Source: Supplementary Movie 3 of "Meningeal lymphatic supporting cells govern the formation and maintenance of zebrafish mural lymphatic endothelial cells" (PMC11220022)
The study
The authors examine cells of the zebrafish brain membranes (leptomeninges) that express the gene ependymin (epd), and their relation to mural lymphatic endothelial cells (muLECs), lymphatic-type cells that normally stay as dispersed single cells and do not form vessels.

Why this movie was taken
It is the drug-treated counterpart of a movie of untreated embryos. One live Tg(epd:mCherry-NTR; lyve1b:EGFP) embryo is shown in a single panel. Magenta: epd-positive cells, which also carry nitroreductase (NTR), an enzyme that makes the drug metronidazole (Mtz) toxic to the cells carrying it. Green: lyve1b-positive cells, which include muLECs and other lymphatic endothelial cells. Mtz was given from 48 to 72 h post-fertilization (hpf); filming ran from 60 to 106 hpf, so it covers the later part of treatment and the time after it. One frame every 20 min for 46.33 h; the printed clock is hours:minutes from the start of filming. Scale bar 200 µm. The view is not stated and no structures are labelled.

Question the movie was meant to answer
What happens to the magenta cells and to the green cells during and after Mtz treatment?

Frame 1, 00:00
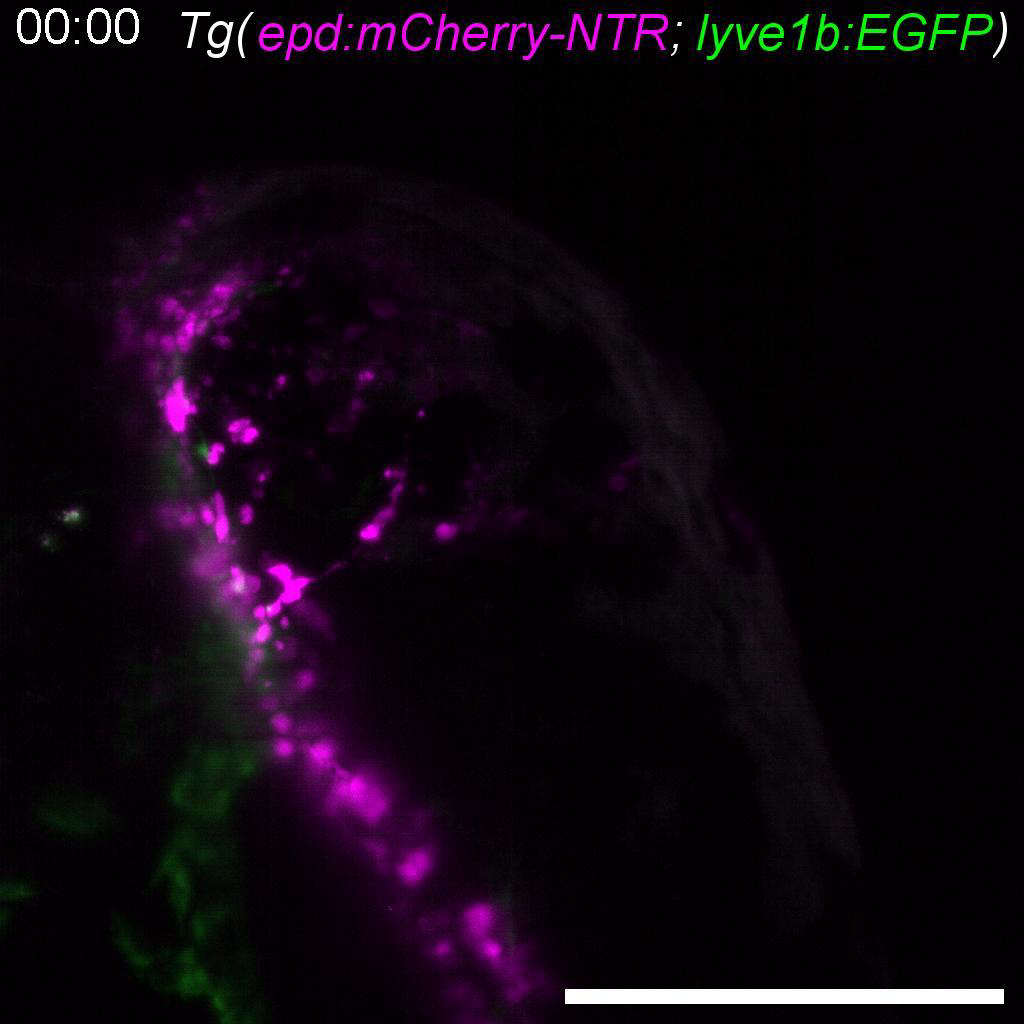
The leptomeninges are thin membranes around the brain, where epd-expressing cells share space with muLECs. In zebrafish, muLECs are known to sprout from veins at about this age, spread over the brain as single cells and take up macromolecules from the surrounding fluid, without forming tubes. The experiment removes a possible source of support or guidance: NTR reduces Mtz to products that damage DNA, killing the epd cells that carry it. The question is whether lyve1b-positive cells still arrive, survive and remain single without them.

Filming begins about 12 h into treatment, and the epd-positive population already looks damaged. Along the border of a domed brain region, probably the optic tectum, mCherry sits mostly in rounded beads and clusters of unequal size, as expected of cells that are blebbing and breaking apart. Some of these bodies could instead be debris inside phagocytes, and no pre-drug frame is available for comparison. Loss is incomplete, since one bright branched cell still extends a thin process over the dome, toward a beaded strand.

Lyve1b-positive cells form a dim, continuous-looking band beside the lower part of the epd-positive border, probably vein or early facial lymphatic endothelium. Only faint traces follow the border higher up, so I cannot identify an established muLEC population over the dome yet.

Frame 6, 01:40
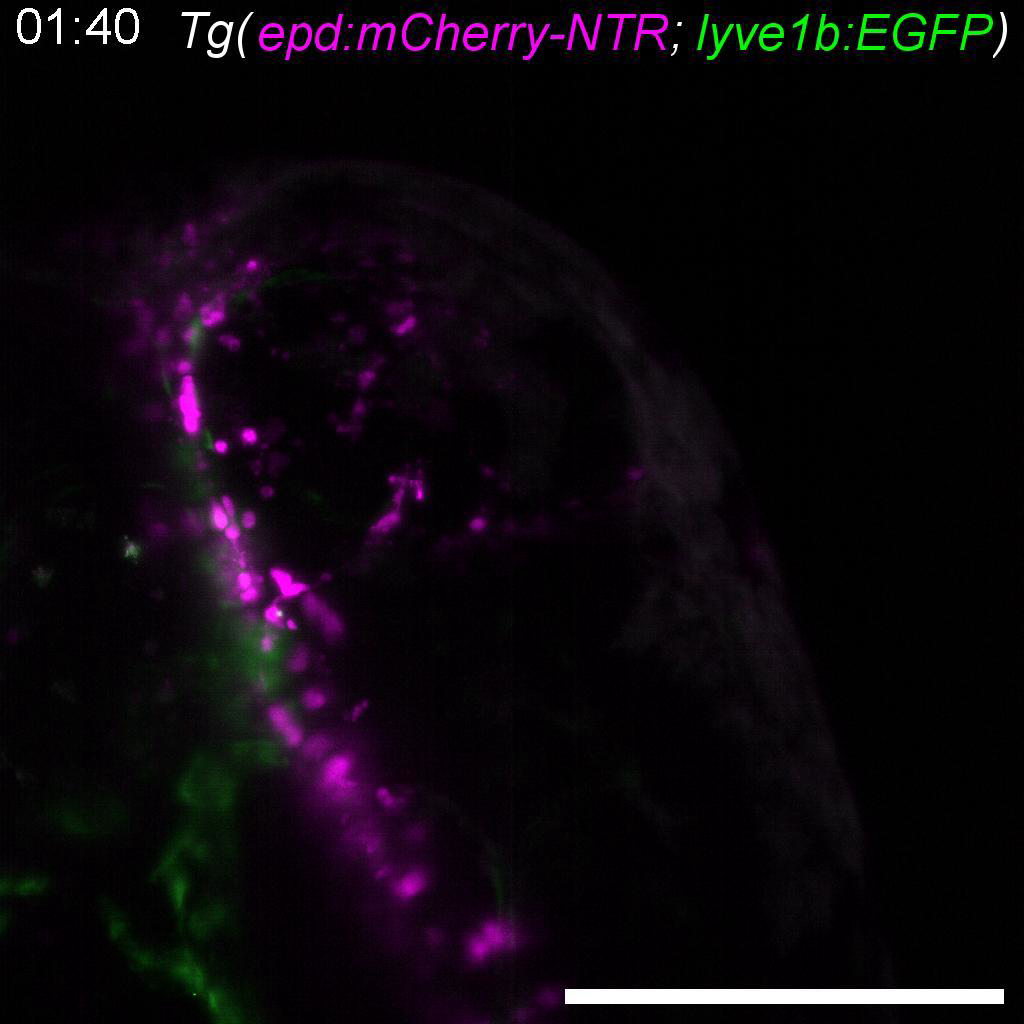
The epd-positive population is still breaking down, and the surviving cells are losing their extended shape. The bright branched cell at the dome's edge contracts to a smaller wedge while its long process thins until only a short stump is clear, consistent with retraction as its cytoskeleton fails. Along the border the mCherry bodies stay separate and rounded, with no sign of a rebuilt sheet.

Not all of this signal is passive debris. On the dome, the rounded body at the end of the beaded strand first elongates and then, within the last 40 min, has short branched tips. That suggests a living cell, either an epd cell that escaped killing or, as plausibly, a macrophage or microglial cell carrying engulfed mCherry. Nothing here marks phagocytes, so I cannot choose between them.

Lyve1b-positive cells show no matching collapse. Their lower band persists, and a thin EGFP line along the upper border is slightly clearer, perhaps because less mCherry covers it or the focus shifted. I see no definite sprouting yet.

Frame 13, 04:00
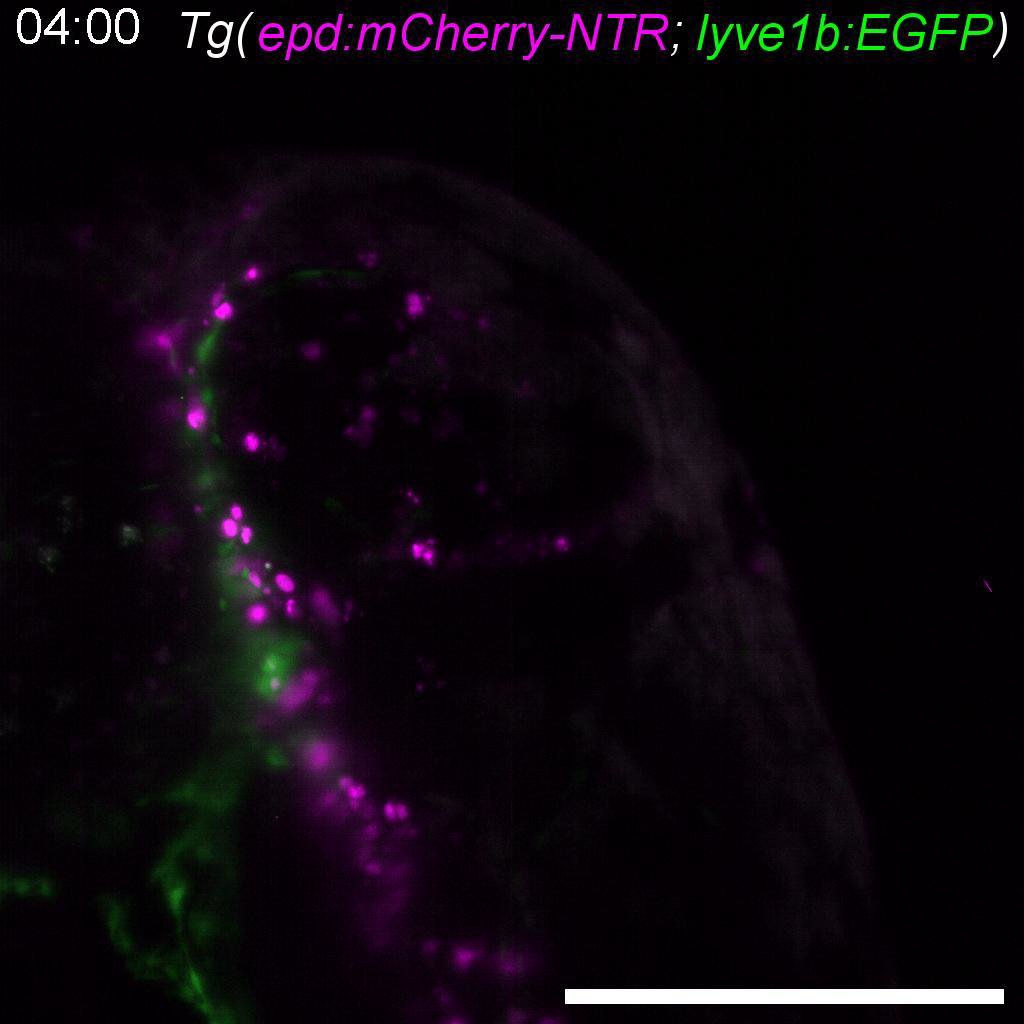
The epd-positive cells keep dying, and the last well-formed one now goes. The wedge-shaped cell at the dome's edge holds its shape and stub until about 02:40, then by 03:20 is a smooth oval body beside small fragments, a quick collapse typical of apoptosis. The long body higher on the border rounds up more gradually, and fewer mCherry bodies remain there, so debris is probably being cleared as well as produced.

On the dome, the beaded strand fades while mCherry bodies change place and shape between frames. Near its old tip a loose ring of beads at 03:40 has dwindled to a few specks by 04:00, while a compact body already lying just below it persists and rounds up. A ring of separate beads is what vesicles inside one phagocyte would look like, but because two bodies lie side by side here, I cannot follow either as one travelling cell.

Lyve1b-positive cells persist. Their line along the upper border is thicker and brighter, more than unmasking alone would easily explain, and lower down a rounded EGFP patch brightens. Mixed-signal spots within it could be mCherry taken up by lyve1b-positive cells, or simply overlap in depth. I see no clear migration over the dome.

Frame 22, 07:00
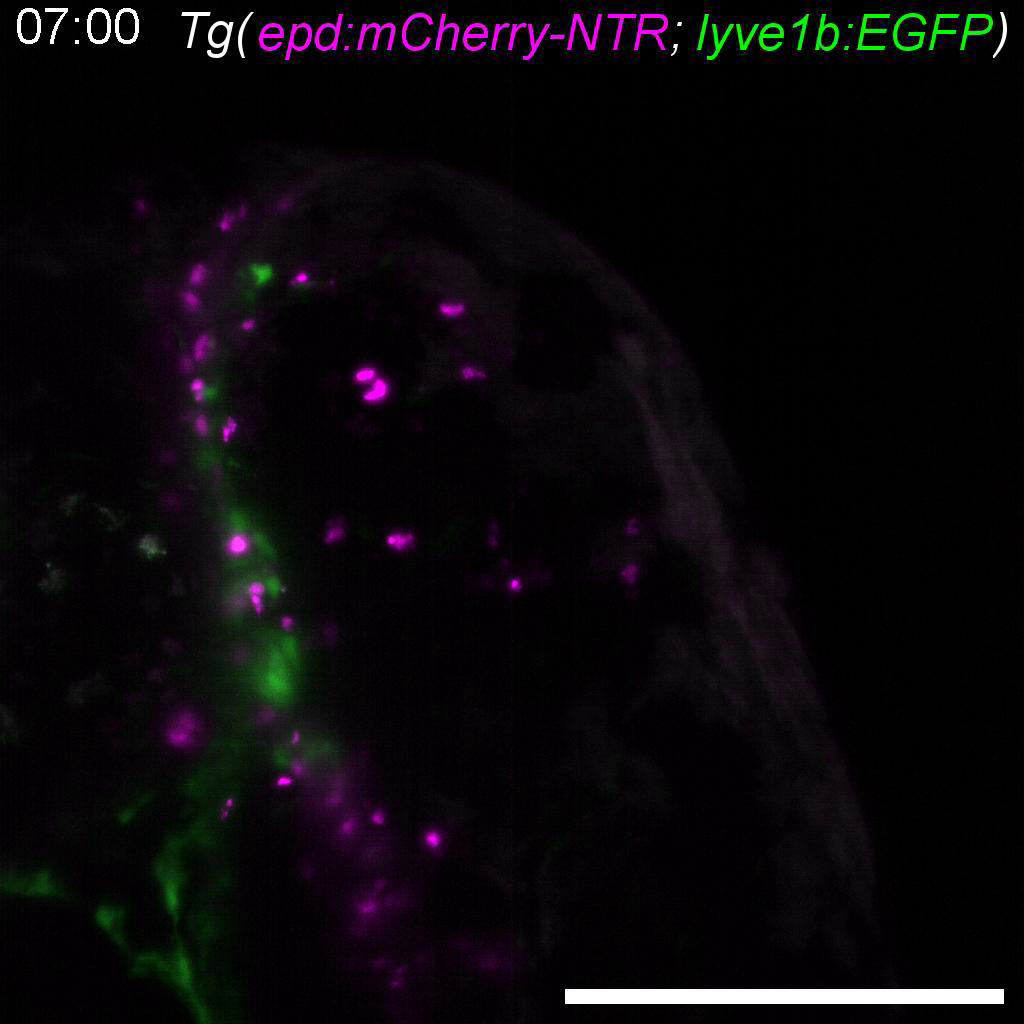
The epd-positive layer has given way to debris being cleared by mobile cells. No extended mCherry cells are visible, and the border's lower diffuse signal thins. Beside the border, a loose cluster of beads seen around 05:20 gathers into a clump, then appears as two large bodies farther onto the dome by 07:00. If this is one cell, it travels about 60 µm in the last hour, strengthening the case for a macrophage or microglial cell whose phagosomes cluster or fuse.

Lyve1b-positive cells persist and probably begin to advance. The rounded EGFP patch lengthens along the border, with more EGFP just above it. The thin upper line gives way to a compact, bright cell nearer the dome's top, consistent with a lyve1b-positive cell migrating along the border, though not across the dome. The mCherry spot within the patch is gone by 05:00. Because mCherry usually survives in lysosomes, overlap with a passing body is now likelier than uptake.

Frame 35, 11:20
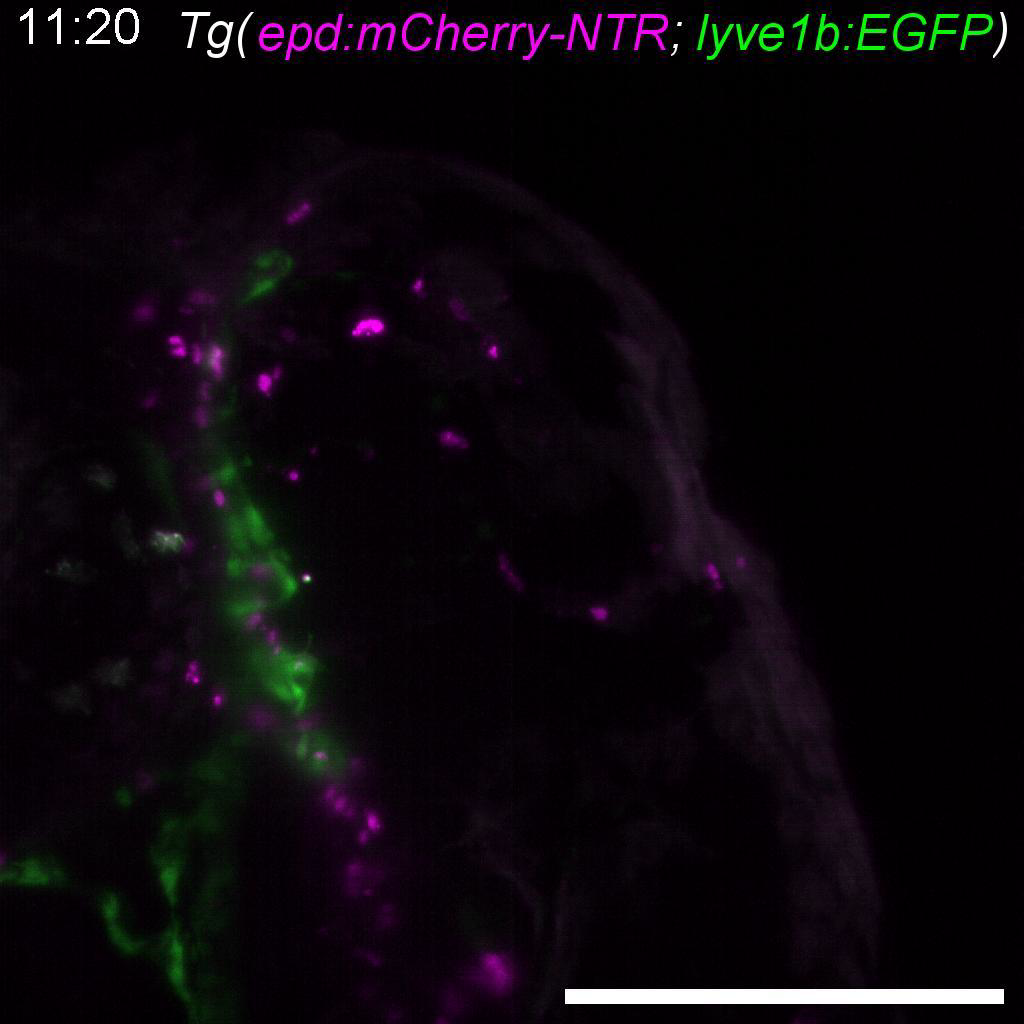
The lyve1b-positive cells are growing or gathering along the border while the last epd-cell debris is sorted and removed, and they do so with no intact epd cells in view, almost at the end of treatment. The dim EGFP above the rounded patch becomes a brighter, mottled cluster with an angular edge pointing toward the dome, and the patch itself turns irregular. This suggests cells spreading and extending protrusions, though I cannot separate division, arrival and rising lyve1b expression. None has crossed onto the dome. The compact upper cell only lengthens in place over four hours, which weakens my earlier reading that it was migrating.

On the dome, the two large mCherry bodies merge into one mass by 08:20, then separate and regroup as they drift. They therefore probably cluster inside a living phagocyte rather than fuse irreversibly. Bright mCherry bodies pass through the EGFP cluster, but a dim one stays among its cells from about 08:20, so limited uptake by lyve1b-positive cells remains possible.

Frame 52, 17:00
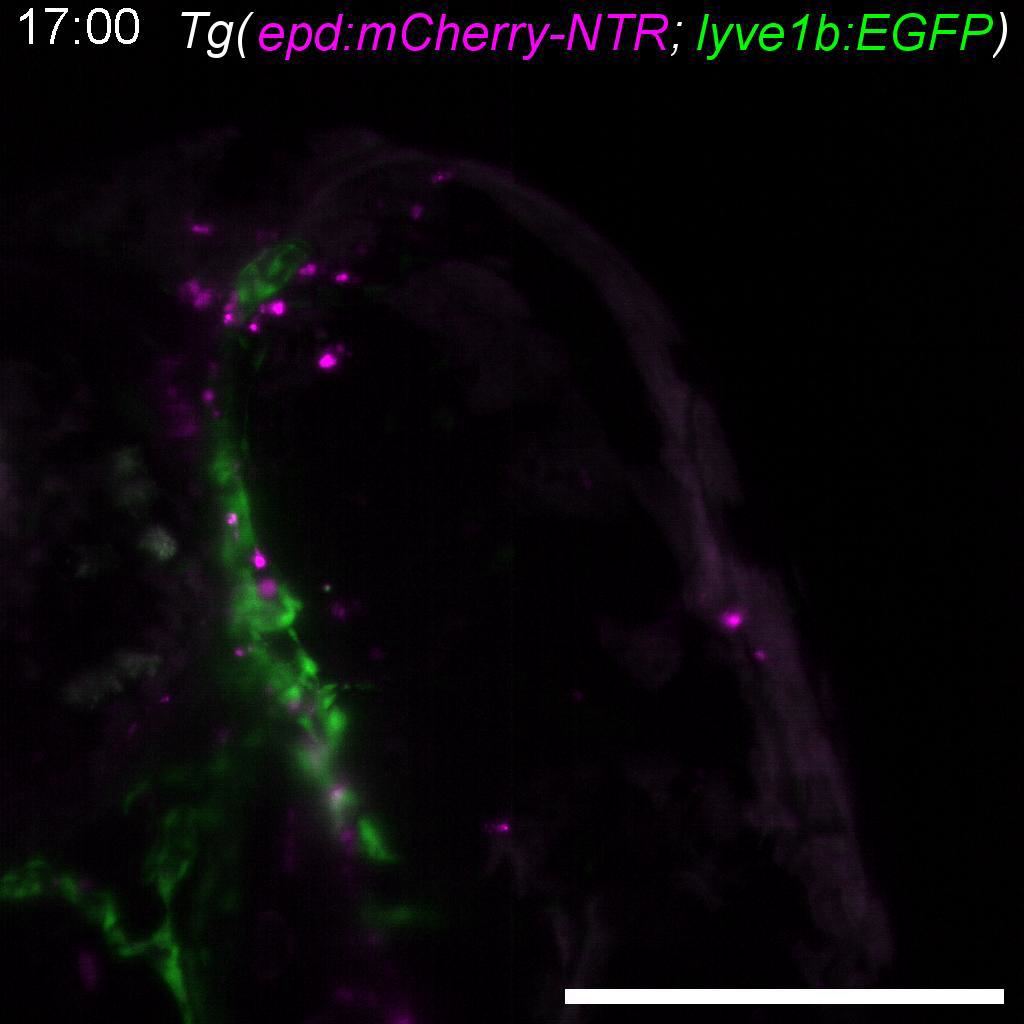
The lyve1b-positive cells are now actively extending and linking along the border, although no epd-cell layer has returned five hours after treatment ended. The lower patch puts out fine, filopodium-like processes toward the dome from 12:20. By 15:00 it carries a bright branched protrusion, and by 16:00 thin strands bridge it to the cluster above. An elongated EGFP cell carries the chain's lower tip about 50 µm farther along the border, mostly by 14:00, probably by migration or sprouting, although a cell entering focus could add to this. The upper cell enlarges and trails EGFP down the border. These contacts make a nearly continuous strip, but I see no lumen, so overlapping single cells remain possible. The dome itself is still uncolonised.

mCherry debris keeps thinning, especially along the lower border, as mobile bodies come and go. The dim body in the EGFP cluster, however, has kept its place for nearly nine hours, which strengthens the case for uptake by a lyve1b-positive cell, though a resident phagocyte at another depth could look the same.

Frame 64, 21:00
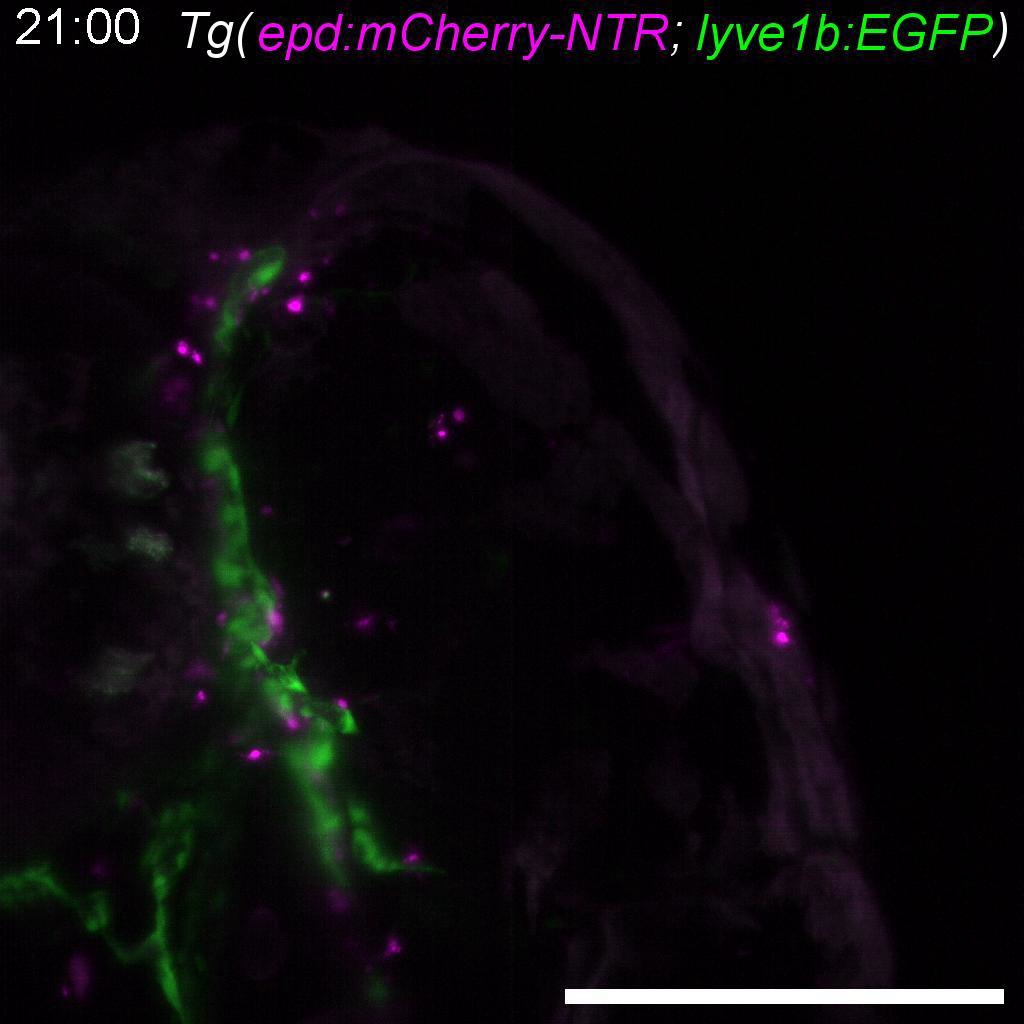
The lyve1b-positive cells now extend away from the border strip while still forming links, nine hours after treatment ended and with no epd-cell layer back. The lower tip cell turns off the border from about 18:20 and lengthens steadily, ending in a fine process about 20 µm beyond its old tip. It heads across the brain beyond the dome's rear edge and not onto the dome itself. This looks like a leading cell sprouting, and it makes the strip's lower end forked. Higher up, spiky protrusions keep being remodelled, and the upper cell slims and stretches down toward the strip, joined to it only by faint strands. The middle segment is smoother, with dark patches inside, but these could be vacuoles or gaps between cells as easily as a lumen.

The long-lived mCherry body sits within a ring of EGFP until about 19:40, supporting uptake, but is a flattened patch at the cluster's edge by 21:00, so a wrapped neighbouring phagocyte remains possible. Elsewhere, bead groups keep regrouping and travelling, including one now far out on the dome, as expected of phagocytes carrying debris.

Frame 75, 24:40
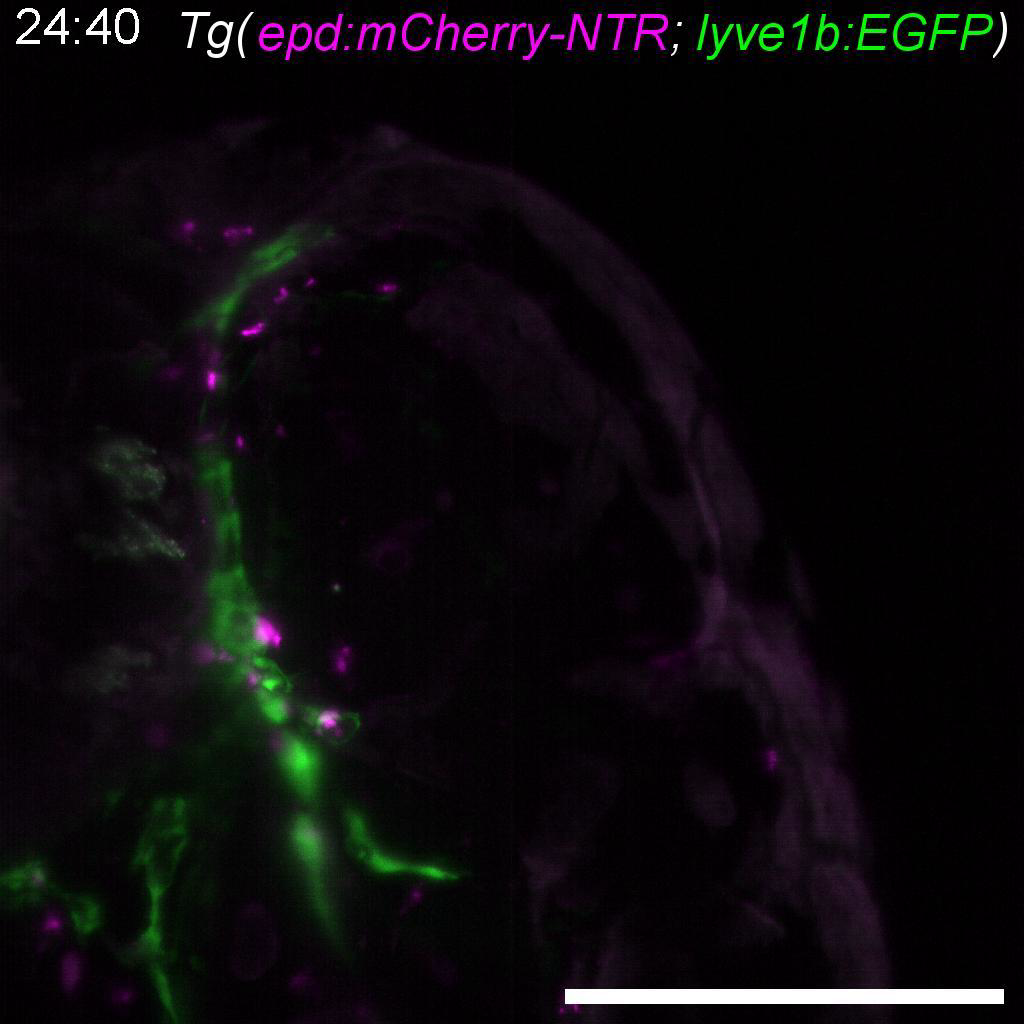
The lyve1b-positive cells are reshaping more than advancing, and parts of their strip are coming apart, about 12 h after treatment ended. The upper cell stretches along the border, its front ending about 25 µm nearer the dome's top, while only faint strands still join it to the strip, so that link was not a stable vessel junction. The lower strip, continuous at 21:00, narrows into two rounded masses with a tapering tail, through rounding up or withdrawal from focus. The sprouting tip cell thins and extends only another 10 µm or so.

The protrusion above it changes most: by 22:20 it is a thin-walled, ring-like cell with a pointed tip, probably swollen around a vacuole; large vesicles are normal in these cells (PMC8067019). A group of mCherry beads settles on it by 23:20, its tip retracts, and the signals overlap by 24:40. It may be engulfing debris, or be a failing cell gripped by a phagocyte. Several mCherry bodies now shift within the cluster, so I can no longer follow the long-lived one with confidence.

No epd-cell layer is back, but a single very faint mCherry ring with a dark centre sits still on the dome from about 21:40. Unlike the roaming beads, it could be one epd-positive cell that survived or has newly switched on the reporter.

